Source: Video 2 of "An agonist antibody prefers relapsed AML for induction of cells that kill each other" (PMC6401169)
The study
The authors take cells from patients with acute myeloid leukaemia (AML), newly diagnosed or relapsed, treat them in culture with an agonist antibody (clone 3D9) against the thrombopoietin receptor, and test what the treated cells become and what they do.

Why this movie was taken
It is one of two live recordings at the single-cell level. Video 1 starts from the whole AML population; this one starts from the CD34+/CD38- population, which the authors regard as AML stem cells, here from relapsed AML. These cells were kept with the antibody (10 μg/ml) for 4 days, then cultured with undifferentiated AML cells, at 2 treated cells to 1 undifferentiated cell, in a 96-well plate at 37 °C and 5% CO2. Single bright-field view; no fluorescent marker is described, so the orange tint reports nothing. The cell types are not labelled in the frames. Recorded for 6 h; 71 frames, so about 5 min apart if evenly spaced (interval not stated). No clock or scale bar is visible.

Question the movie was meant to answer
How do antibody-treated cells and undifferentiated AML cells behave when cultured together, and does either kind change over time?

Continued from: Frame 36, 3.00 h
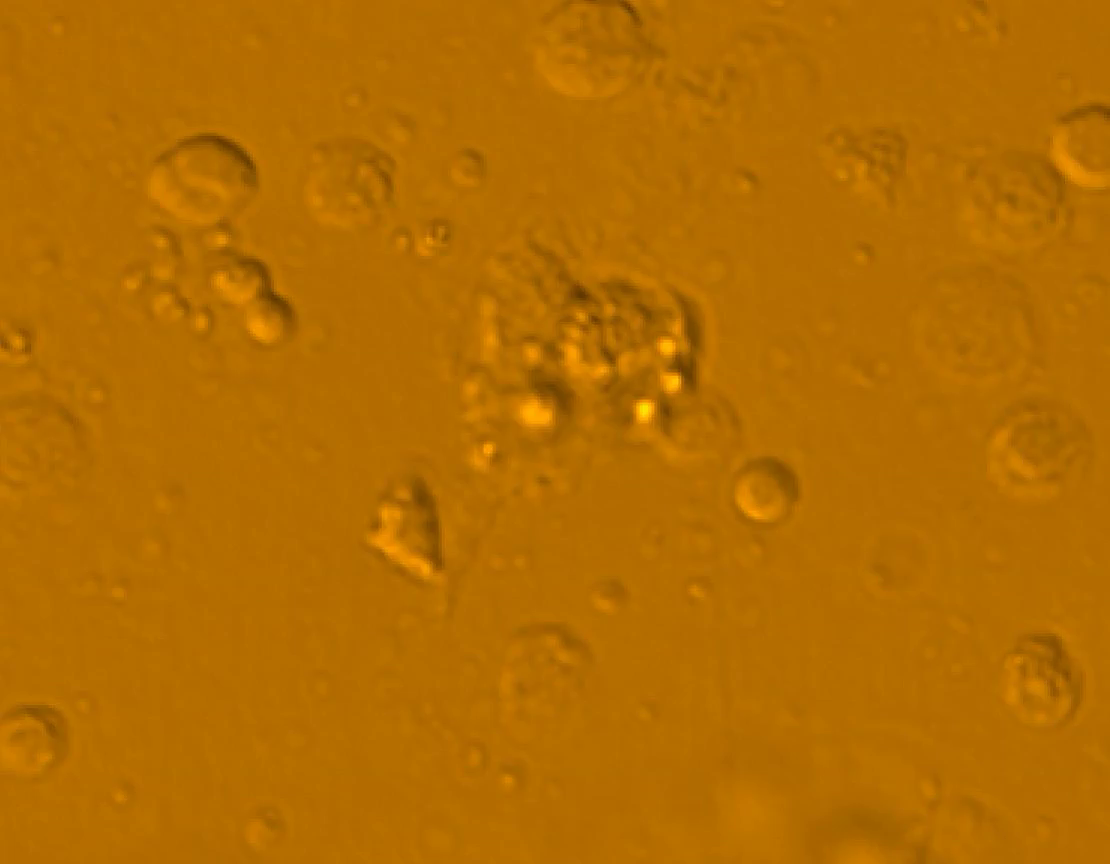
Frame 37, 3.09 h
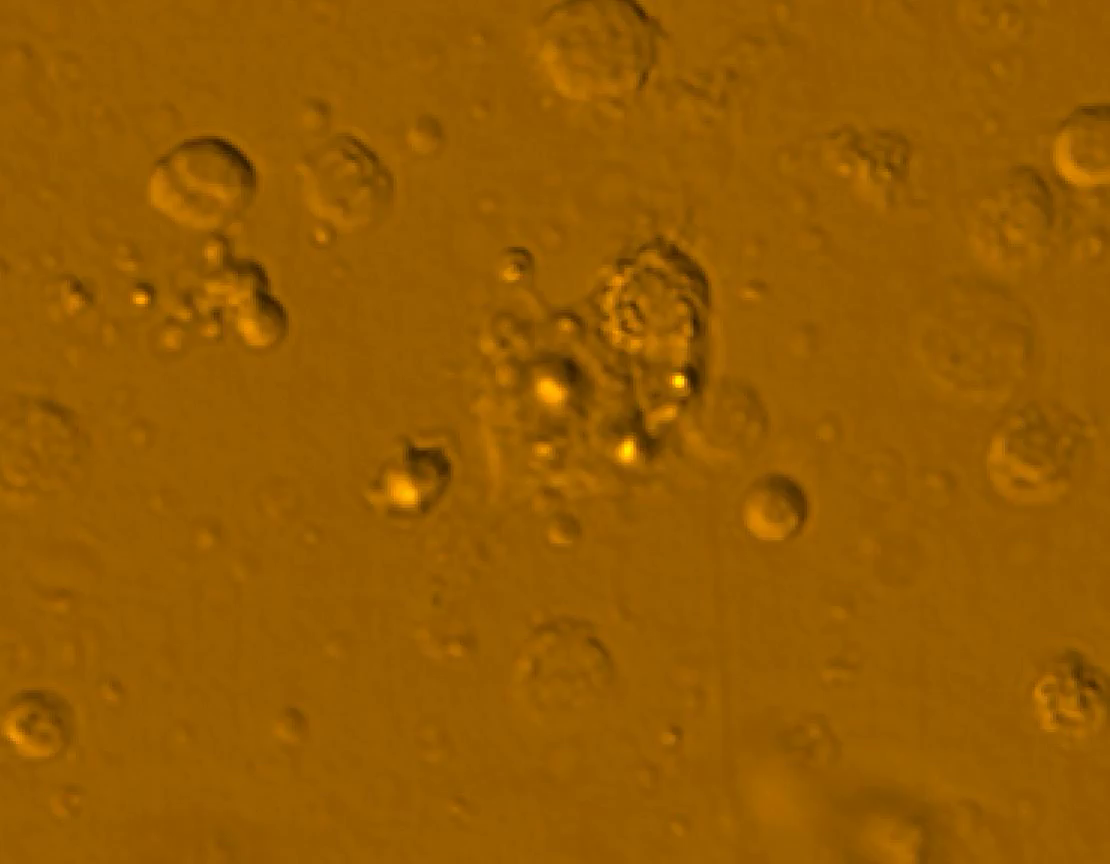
The granular cell is pulling itself back together, so the joined sheet of 3.00 h was a brief spread state rather than a lasting merger. Within about 5 min its ragged sheet becomes a compact oval body with a scalloped, finely spiked rim, while a narrower portion trails toward the refractile beads. Actomyosin contraction behind a ruffling front would produce this polarised form. The beads remain discrete beside or over that trailing part, consistent with bound, dragged or recently engulfed material; bright field cannot show whether they are inside.

The spread cell stays thin around the persistent refractile sphere. Its free edge now arches inward between the granular cell and a small round body held by a fine strand, suggesting membrane under tension between attachment points.

The wedge-shaped cell rounds into two unequal lobes and shifts closer to the group without clear contact. Crawling or renewed blebbing could explain this, so its smooth shape was only temporary.

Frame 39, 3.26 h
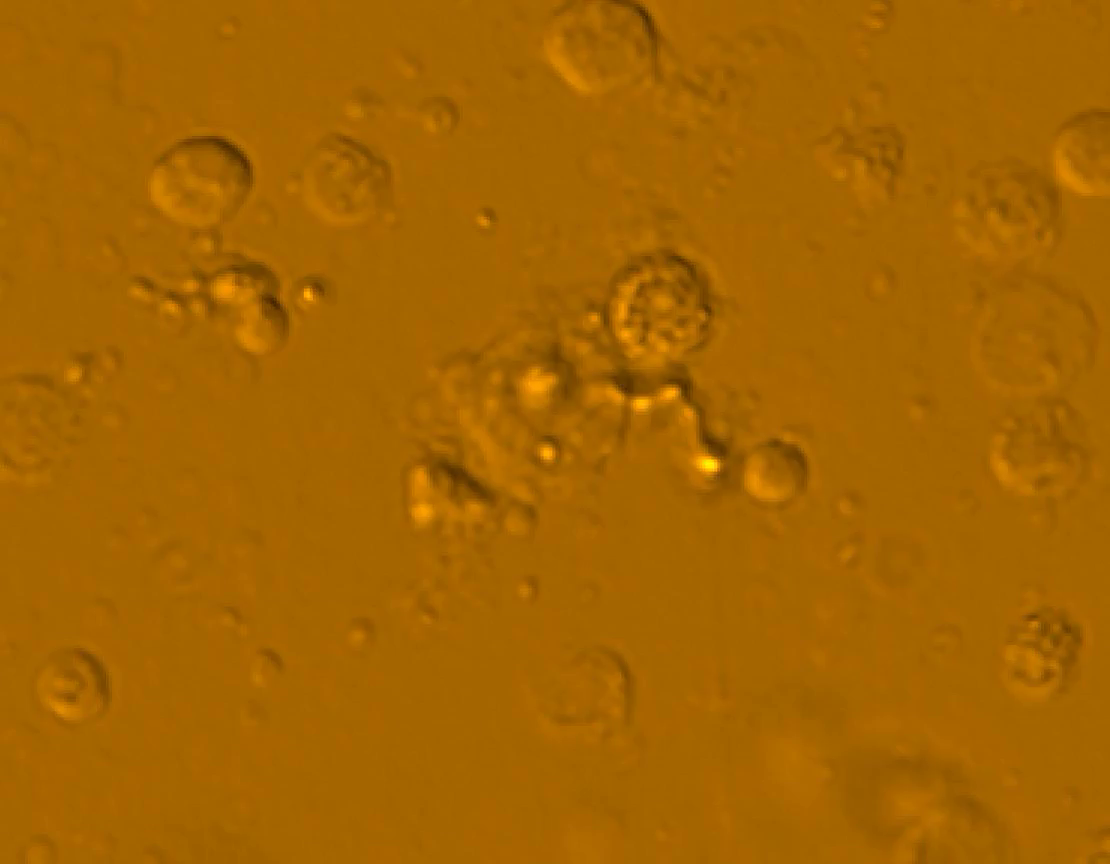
The granular cell is probably disengaging from the refractile material and restoring its cortical tension. Its tapered rear first narrows into a strand tipped by a bright bead, then the cell rounds into a crisp, intact sphere above that strand. The strand now runs from the spread cell's territory in a kinked arch, with fine threads beneath it like membrane held at adhesion points, and its tip has lengthened toward a smooth round cell without clearly touching it. This could be a retraction tail, a process of the spread cell, or the earlier lobed body stretched out. My suggestion at 3.00 h that the material was captured and broken up is therefore weakened: at least some beads belong to a continuous structure.

The spread cell ruffles, throwing curved folds from its free edge, then flattens again within about 5 min. Its refractile sphere loses its sharp outline, which suits flattening or partial covering by membrane; uptake remains unproven. The wedge-shaped cell sharpens again and reaches the spread cell's margin, so its approach looks sustained, though attraction is only a guess.

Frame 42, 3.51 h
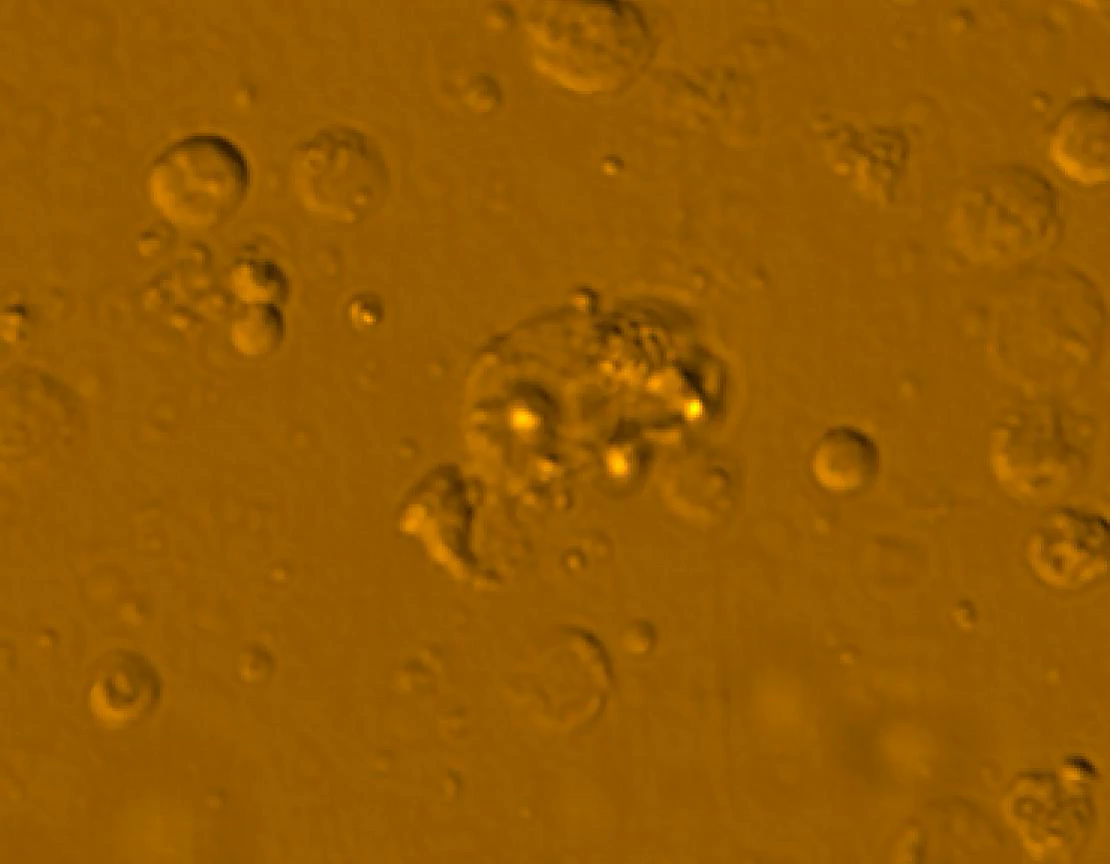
The granular cell re-engages the spread cell, so the disengagement I proposed at 3.26 h was only a brief rounding phase. Within about 5 min it flattens again into a ragged sheet. It then elongates with a scalloped rim and, by 3.51 h, shares what looks like one arched margin with the spread cell, consistent with ruffling and close adhesion. Fusion is not shown.

The strand shortens and bends, lies between the two cells, then gives way to separate refractile bodies within or over the complex. Retraction or gathering of captured material would explain this; bright field cannot prove uptake. The pale disc now at the complex's edge is probably the faint round cell that has lain beside this group since the start, so it is neither a new bleb nor a cell that has just swollen. Over 3.5 h near the spread cell it has stayed pale and whole, which means either a living, flattened cell that is not attacked or one already dead when recording began.

The smooth round cell near the strand's former tip moves away intact, so proximity did not lead to capture. The wedge-shaped cell stays by the spread cell and stretches into a tapered crescent, suggesting adhesion or crawling. Far away, a heavily blebbed cell develops fewer, larger lobes, again without contacting the complex.

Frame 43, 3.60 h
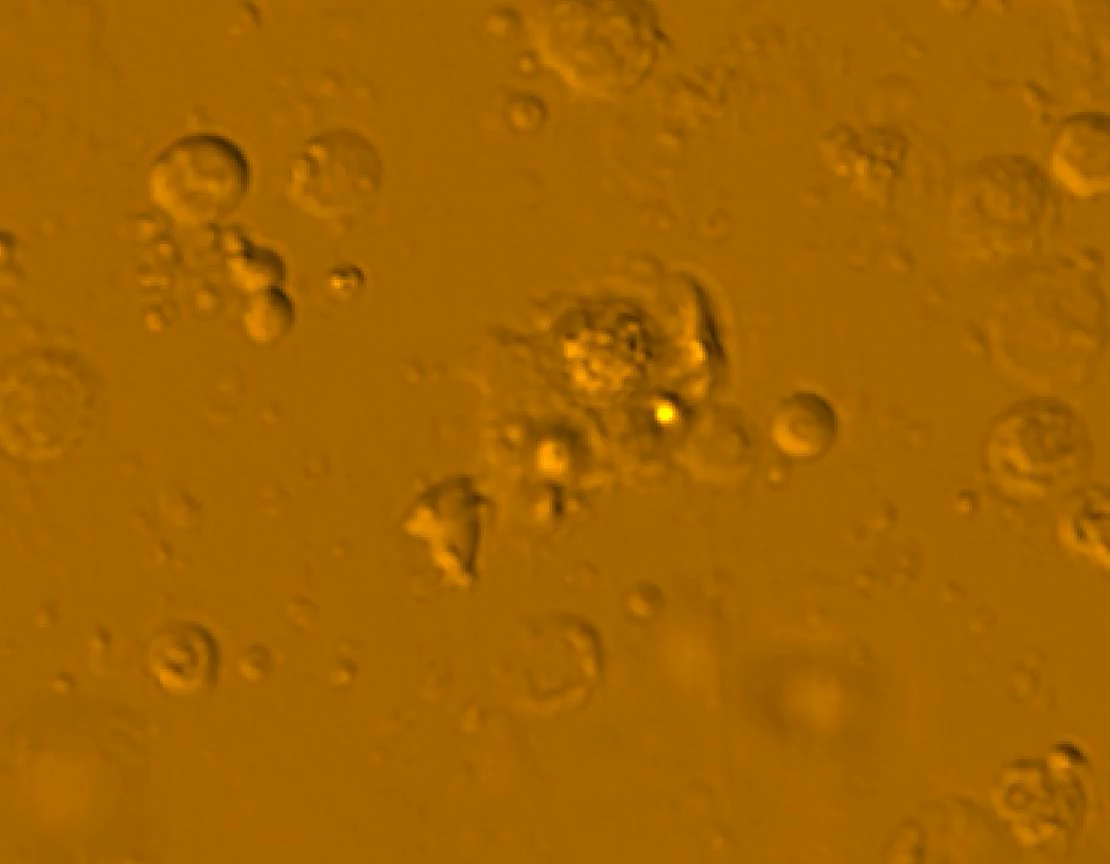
The granular cell is probably pulling its cortex back in, so the arched margin it seemed to share with the spread cell was a brief ruffle, not fusion. Within about 5 min its scalloped, elongated form gathers into a compact, coarsely granular body, and a thin, curved fold stands apart at the far side of the complex, consistent with a lamella lifting or folding as actomyosin tension rises. The spread cell persists as a faint, wrinkled sheet around the refractile sphere, which keeps a distinct outline. Another bright body remains between the granular cell and the pale disc, so if prey is held here, it has not been visibly broken down.

The pale disc stays flat beside the complex without bursting. The smooth round cell, which had moved away, is now closer to it, suggesting wandering or drift rather than escape or attraction. The wedge-shaped cell shortens into an angular body with pointed corners and a clearer gap from the spread cell, so its adhesion there was loose or temporary.

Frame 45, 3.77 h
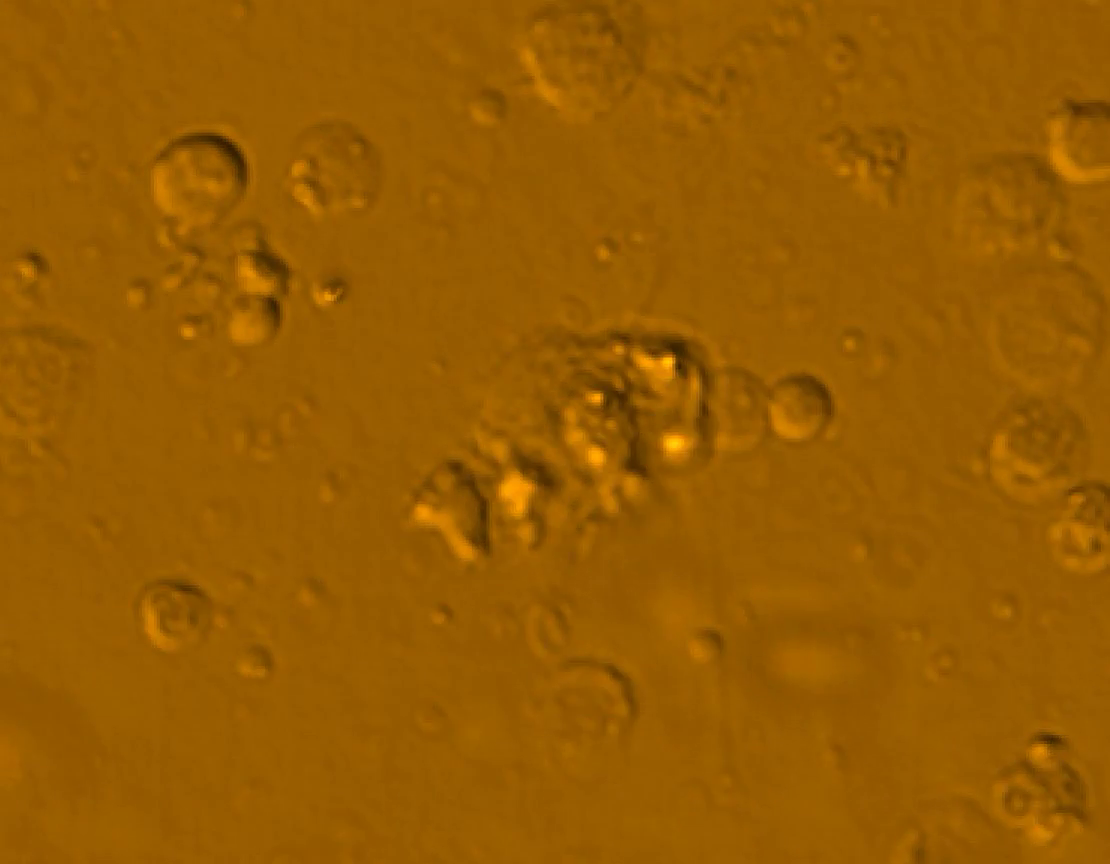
The granular and spread cells have resumed ruffling and spreading, so the compaction at 3.60 h was another brief contractile phase. The detached-looking fold first thickens into a sausage-shaped ridge, then by 3.77 h joins a broad, arched margin around the complex, as expected of an actin-driven ruffle settling into a lamella. The granular centre shifts toward the trapped material and loses its compact outline within a wrinkled sheet.

The bright body now lies inside that arched margin. This fits a membrane cup closing around prey, but membrane lying over or under it would look the same. The refractile sphere, distinct until 3.69 h, becomes an irregular, angular body nearer the wedge-shaped cell. Deformation by pulling membrane or partial breakdown could explain this; a living cell changing shape is also possible.

The pale disc stays intact against the margin, and the smooth round cell, after a small, transient surface bulge, now touches it without visible damage.

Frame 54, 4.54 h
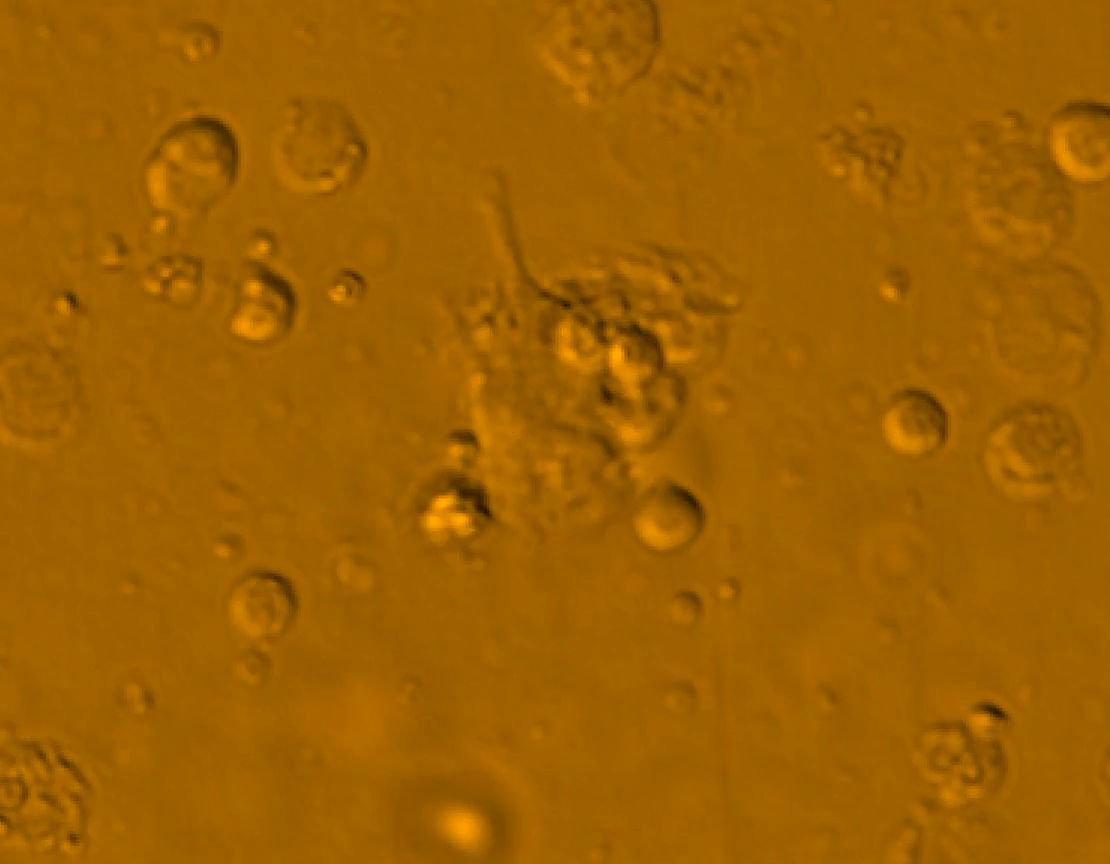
The spread and granular cells are cycling between adhesion and contraction, and one refractile body they held is probably released whole. The arch of 3.77 h opens by 4.03 h as the spread cell flattens, so it was probably not a sealed phagocytic cup. The trapped body rounds up at the sheet's edge; by 4.20 h it is missing there, and a crisp, smooth sphere of about the same size lies nearly one diameter outside. A cell arriving from the fluid is less likely, since the nearest out-of-focus body is still visible beside it. The other bright bodies stay at the edge as a lobed group. The granular cell crosses the sheet and by 4.46 h is compact, with a long tapered process pointing away. Within about 5 min it spreads into a ragged veil while the process thins, consistent with a dendrite-like extension or retraction fibre.

A pale, flat cell meets a fine process of the spread cell at 3.94 h, moves about its own diameter toward the sheet by 4.20 h and is squeezed into a loop on the way. Pulling by the spread cell would explain this. Its rim still shows at or through the sheet at 4.20–4.46 h, so it is probably overlain, not engulfed. The smooth round cell, which had touched only the pale disc, moves off intact and tells little about killing. The wedge-shaped cell contracts into a knobbly, refractile mass: blebbing or early death.

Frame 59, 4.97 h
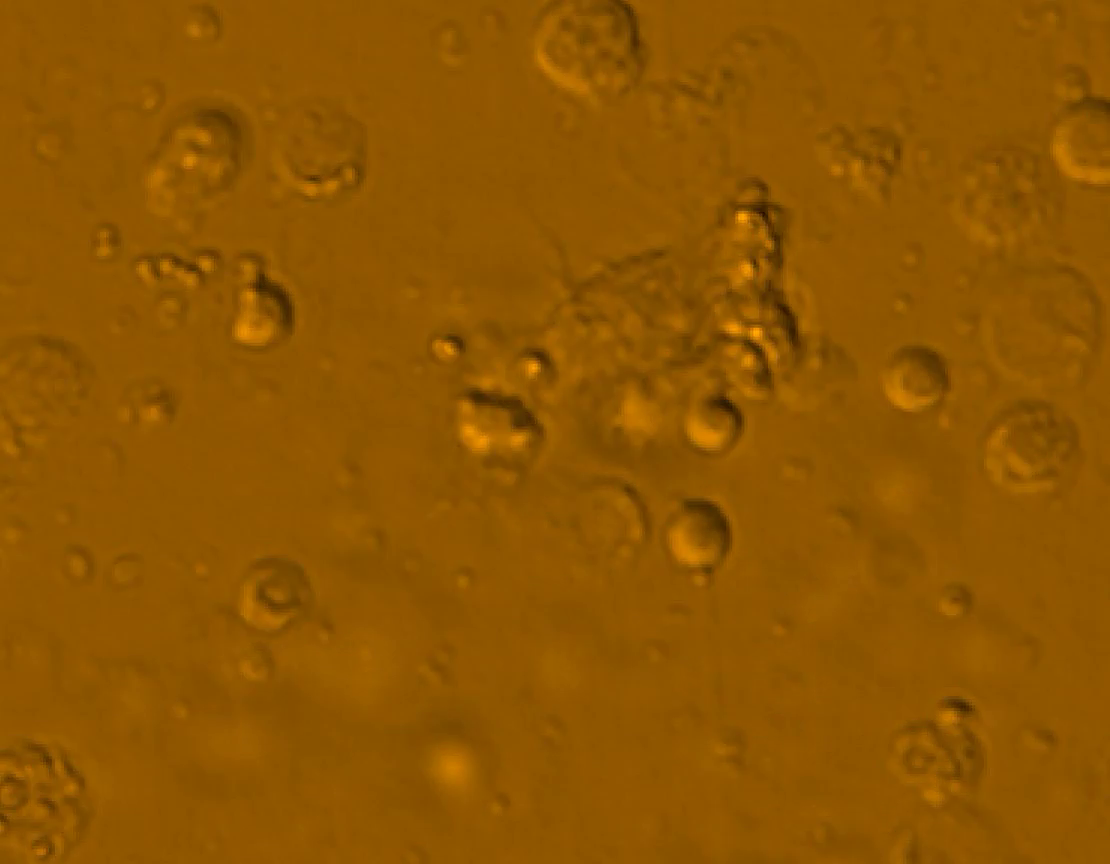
The granular cell pulls away from the spread cell and its refractile cargo, then reaches back, so their adhesion is reversible and the bodies are bound rather than securely swallowed. By 4.71 h its ragged veil has gathered into a compact, tapered body, leaving the bright bodies as a joined pair at the sheet's edge. It rounds up, then by 4.97 h stretches into a column whose near end meets them. Its fine granular texture gives way to coarse knobs along the whole column, so blebbing, as in the dying cells nearby, explains this as well as actomyosin-driven re-extension does. One body now stands apart as a smooth sphere, with no visible breakdown.

The spread cell loses its long process, but keeps a thin sheet with fine spikes and a taut, arched edge, so its adhesions persist. Its withdrawal by 4.63 h uncovers the whole rounded outline of the pale cell beside the sphere released at 4.20 h. That cell had therefore lain beneath or against the sheet; it was not engulfed and has not burst.

The wedge-shaped cell moves closer and broadens, but stays knobbly and refractile, so whether it is recovering or dying is still open.

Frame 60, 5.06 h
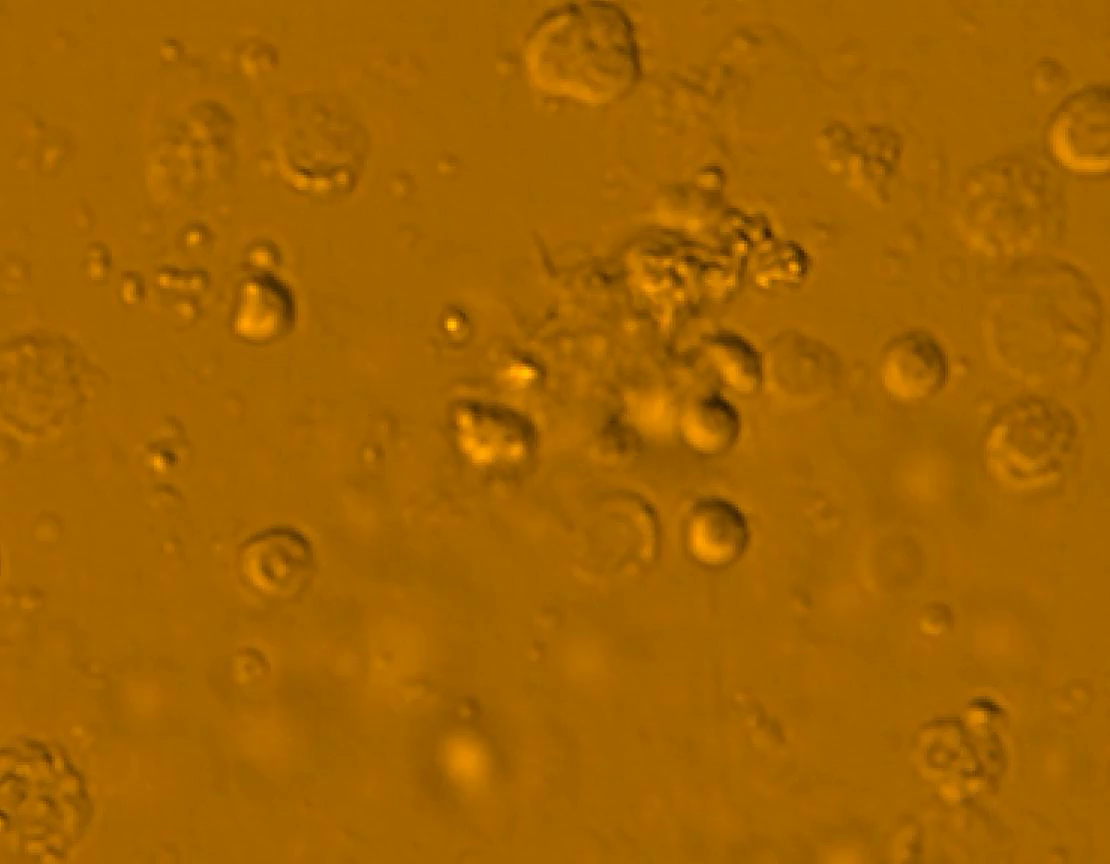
The granular cell lets go of the refractile bodies again and its surface breaks into coarse folds and knobs over the spread cell, so the contact at 4.97 h lasted only minutes. Its upright column becomes a wrinkled mass along the sheet's margin, with a knobbly lobe projecting outward. Vigorous ruffling with blebbing would produce this within about 5 min; so would early apoptosis, since no smooth, granular body remains visible. The spread cell's own body may also be thickening there, because the boundary between the two cells is lost; fusion is not shown.

The two refractile bodies stay at the sheet's edge, one a smooth sphere and the other now a smooth dome, beside the intact pale disc. Their clean outlines after the granular cell's withdrawal support reversible binding over uptake or digestion. The spread cell keeps a fine spike on its far side, so some adhesion there probably holds.

Away from this group, the cell that had merged from blebbed lobes into a bean and then an oval turns faint and granular. It was still refractile at 4.89 h and fades within about 10 min without obvious enlargement and without contact with the complex. Loss of dense cytoplasm through a failing membrane, as in secondary necrosis, fits its blebbing history better than simple flattening.

